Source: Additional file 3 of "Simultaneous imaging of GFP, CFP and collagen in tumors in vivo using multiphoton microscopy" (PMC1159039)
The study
The authors develop a multiphoton method to separate GFP, CFP and collagen signals in living tumors, so that two carcinoma cell populations can be compared in the same environment. MTLn3 rat mammary carcinoma cells were injected as a mixture into the mammary fat pad; for motility comparisons the hosts were SCID mice. Tumors were exposed and imaged 3 to 4.5 weeks later under isoflurane anaesthesia.

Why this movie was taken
It is a high-magnification time-lapse of individual cells in a mixed tumor. White: CFP, cells of high metastatic potential. Green: GFP, cells of low metastatic potential (CFP signal subtracted). Purple: collagen fibers, by second harmonic generation. Excitation 880 nm, 40x water objective. Single panel, 20 frames. Time-lapses were generally taken over 30 min; this movie's frame interval is not stated. No clock or scale bar is visible in the frames supplied.

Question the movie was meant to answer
How do individual tumor cells of the two populations behave in the living tumor, in shape, position and relation to the collagen fibers?

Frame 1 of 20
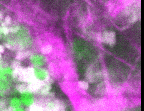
This is a living mammary tumor in which two carcinoma populations share the same stroma, so differences in behaviour should reflect the cells more than their surroundings. CFP marks the highly metastatic cells and GFP the weakly metastatic ones, while second harmonic signal comes from ordered fibrillar collagen, mostly type I in mammary stroma. In other work on MTLn3 tumors, a minority of carcinoma cells crawl, often along collagen fibers that serve as adhesive tracks toward vessels, while most stay put. The movie tests which cells here change shape or place, and whether they use the matrix.

At the start, the two populations lie intermixed in a crowded nest, with compact, rounded GFP cells pressed directly against a mass of CFP cells whose borders are hard to resolve. A thick collagen band flanks the nest. Beyond it, thin fibers outline dim, rounded compartments, possibly fat-pad adipocytes or weakly labelled tumor cells. A few small, isolated CFP-positive bodies sit on or beside the collagen, outside the nest. They are probably single tumor cells that have entered the stroma, though autofluorescent host cells such as macrophages are possible. None shows a clear protrusion, and one frame cannot tell whether any is moving.

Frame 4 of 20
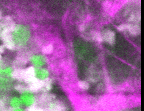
The cells of the nest and the two small bodies on the collagen hold their places, so any crawling over this interval is confined to a few cells. The clearest candidate lies in the stroma opposite the nest. A faint CFP-positive area there becomes a bright elongated strip by frame 2, then widens into a lobed body that bulges into the neighbouring dim compartment, while its narrow tip stays near a thin collagen fiber. A CFP cell advancing from an adhesion at the fiber, with actin-driven protrusion at its front, could produce this sequence.

A changing depth of view is an equally serious explanation: over the same frames a GFP cell at the nest's edge gains a sharp, round outline, the thick collagen band dims, and the thin fibers sharpen. Neither the GFP cell's apparent rounding nor the dimming is therefore good evidence of cell contraction or matrix breakdown. Migration would need this CFP body to keep advancing relative to the fibers beside it.

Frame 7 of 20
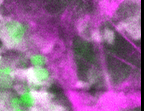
The nest shows no clear crawling: the central pair of touching GFP cells stays in place beside the collagen. The CFP cells around them change more. CFP fades beneath the pair, leaving a more compact bright cell against the lower GFP cell, and by frame 7 a bright CFP area stands out farther along the nest margin, beside another GFP cell. Retraction of one cell and entry of another could do this, but a focal plane sliding through stacked cells is likelier, because thin stromal fibers sharpen as the collagen-borne bodies blur. The lower GFP cell's paler look fits CFP-cell overlap in depth rather than a change in expression.

The GFP cell at the nest's upper edge shifts away from the collagen, mainly by frame 7, and overlaps its CFP neighbour. This could be real displacement or a tilted cell cut at another level. In the stroma, the candidate CFP body broadens along a sharpening fiber without a clear advance along it, which weakens the case for migration.

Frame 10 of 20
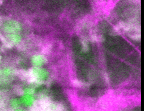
The most active cells are now the small CFP-positive bodies at the collagen junction, not the candidate along the thin fiber, which still makes no clear advance. The body on the fiber side of the vertical septum is compact through frame 8, stretches toward the fiber in frame 9 and is nearly gone by frame 10. Across the septum, a blunt CFP finger then enters the dim compartment. The septum barely moves, so local retraction and protrusion are plausible, the finger probably being an actin- or pressure-driven front. One cell squeezing past the septum is possible: in frames 8 and 9 CFP weakens at the septum but does not break, joining the fiber-side body to one that sits astride it, beside the place where the finger emerges. Two touching cells, one lost and one revealed by a small depth shift, would look much the same, and motile, autofluorescent host leukocytes remain possible.

In the nest, the upper GFP cell drifts farther from the collagen and looks two-lobed at frame 10. It may be deforming, or two overlapping cells may be separating in view; division is not shown. The touching GFP pair stays put, while the CFP mass at the nest margin recedes along its bright GFP neighbour.

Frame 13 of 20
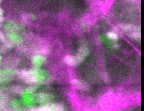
The CFP finger across the septum now behaves like a crawling cell, the strongest evidence of migration so far. Its tip turns toward the collagen band beside the nest in frames 11 and 12, and by frame 13 a bright, compact front sits on that band while its link to the junction fades. The collagen holds position, so this stepwise advance is hard to blame on focus alone. The cell probably protruded, gripped the fibers and released its rear, though a motile host leukocyte could look similar.

On the other side of the septum, the candidate CFP mass grows a faint bulge at frame 11 that becomes a bright lobe at frame 12, then a compact body beside a new GFP patch. The abrupt brightening suggests a cell entering the focal plane; the patch may be a GFP cell or imperfect CFP subtraction.

In the nest, the touching GFP pair stays put. The upper GFP cell looks single again at frames 11 and 12, so its two lobes at frame 10 probably did not signal separation.

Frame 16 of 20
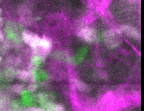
The CFP cell crosses the collagen band and reaches the nest, which strengthens the case for migration. Its front broadens on the nest side at frame 14 while its rear still lies in the compartment. By frame 15 the rear has gone and the body stretches to a brightening CFP cell beside the touching GFP pair. This order fits front protrusion, adhesion and rear retraction, with the collagen as foothold rather than barrier. By frame 16 a bright, elongated CFP body extends toward the upper GFP cell. It may be the arriving cell, the resident, or both overlapping.

The crossing does not empty. At frame 16 a weaker strand lies across the band, continuous with a GFP-like patch where the first crawler's rear had been, so a second cell has probably entered the track. It may have come through the septum: a faint, GFP-leaning strand spans the septum at frames 14 and 15, from the compact CFP body toward the compartment, and by frame 16 that body has dimmed as another appears on the compartment side. Tumor cells and macrophages follow one another along fibers in other mammary tumors, but cell identity through the septum is not certain, and the patch could be a GFP cell or imperfect CFP subtraction. The touching GFP pair stays put, while the upper GFP cell dims before CFP covers it, probably leaving focus.

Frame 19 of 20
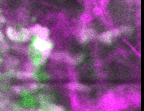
The bright CFP body at the nest edge now resolves into two, favouring the earlier idea of two overlapping cells. One end pushes deeper into the nest through frame 17, and by frame 18 it is a separate elongated cell lying over the upper GFP cell's position. Its tip then stops, and the body bends into a crescent at frame 19, which fits protrusion followed by a pause or turn. The other CFP cell stays against the touching GFP pair and rounds up a new lobe that reaches back toward the first. A division is unlikely, as no mitotic rounding precedes the split.

The strand on the crossing persists, running from the compartment over the collagen band to the nest. Its part in the compartment looked GFP-like at frame 16 but reads as CFP from frame 17, and CFP strengthens on the band at frame 18. A cell does not switch reporters that fast, so imperfect CFP subtraction, or one cell replacing another, is likelier. Its rear starts to shorten at frame 19, so a second cell is probably taking the same crossing.

The GFP pair keeps its place; its upper cell looks longer, but imperfect CFP subtraction along the very bright neighbour could exaggerate that.

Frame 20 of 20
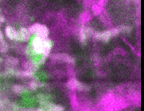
The second CFP cell on the crossing appears to pull in its rear. Its faint tail still reached into the compartment at frame 19; now the tail is gone and CFP ends on the collagen band, in a smooth arc leading to the nest. The band hardly moves, so rear release by actomyosin contraction is probable, though so dim a tail could also leave focus. The GFP patch beside it fades too, which favours imperfect CFP subtraction over a separate GFP cell.

At the septum, the compartment-side CFP body narrows into a finger like the earlier crawler's, while its neighbour stretches toward the septum until the two nearly meet. Another cell may be starting this route, but neither body is seen to pass the septum here.

In the nest, the CFP lobe swells slightly, the crescent holds its place and the GFP pair stays put. Overall, the clearest crawling came from CFP-positive cells using collagen as a foothold, which fits their higher metastatic potential, but one field cannot compare motility rates or exclude host leukocytes.

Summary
This mammary tumor mixes a largely stationary nest of carcinoma cells with a few motile cells in collagen-lined stroma. In other work, such cells crawl by actin-driven protrusion, adhesion to fibers and actomyosin release of the rear; none of these molecules is imaged here. Times are frame numbers, because the interval is not stated.

Through frame 9, the touching GFP pair keeps its place, and most CFP changes could reflect shifting depth. At frame 10, a CFP-positive finger enters a stromal compartment. Its front reaches the collagen band by frame 13, and it crosses to the nest at frames 14 and 15 as its rear leaves the compartment, an advance of about three GFP-cell diameters in five frames. By frame 16, a bright CFP body lies at the nest edge; by frames 18 and 19 it resolves into two, one bending into a crescent. A fainter strand occupies the same crossing from frame 16, shortens at frame 19 and loses its tail by frame 20. Signal spans the septum at frames 8 and 9 and again at 14 and 15, so cells may pass it, but no single cell is followed through.

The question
The movie answers it partly. Individual CFP-positive cells elongate, turn and cross collagen, most convincingly in frames 10 to 16, and change shape within the nest in frames 17 to 20. Collagen seems to serve as foothold and crossing point; sustained crawling along one fiber is not shown. The central GFP cells mostly hold position from frame 1 to 20. The upper GFP cell shifts in frames 7 to 10 and dims from frame 13, probably by leaving focus, before CFP covers its place.

This contrast fits higher motility in the highly metastatic population but does not establish it. There is one field, few cells, drifting depth, imperfect spectral separation and possible autofluorescent leukocytes.

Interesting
First, a second strand takes the first cell's crossing in frames 16 to 20. This could mean a reusable matrix gap, or cells following a shared cue; in other mammary tumors, tumor cells and macrophages alternate in streams along collagen fibers (PMC8234170). Its apparent GFP signal at frame 16 and CFP from frame 17 point to imperfect subtraction or two successive cells. Confidence is moderate to low. Tracking cells in z-stacks, with macrophages labelled and EGF receptor inhibited, would test it.

Second, the clearest crawler moves from stroma into the nest, not outward. It could be a tumor cell rejoining the nest, or a leukocyte patrolling it. Confidence in the direction is fairly high, but low in identity. Emission spectra and a host leukocyte reporter would decide.

Third, the collagen band beside the nest loses about 40% of its signal where no cell crosses it, without narrowing, while other collagen in the field brightens. Cells may digest fibers, but focus drift is likelier, so confidence in remodelling is low. Drift-corrected second harmonic stacks, with and without protease or myosin inhibitors, would separate these.

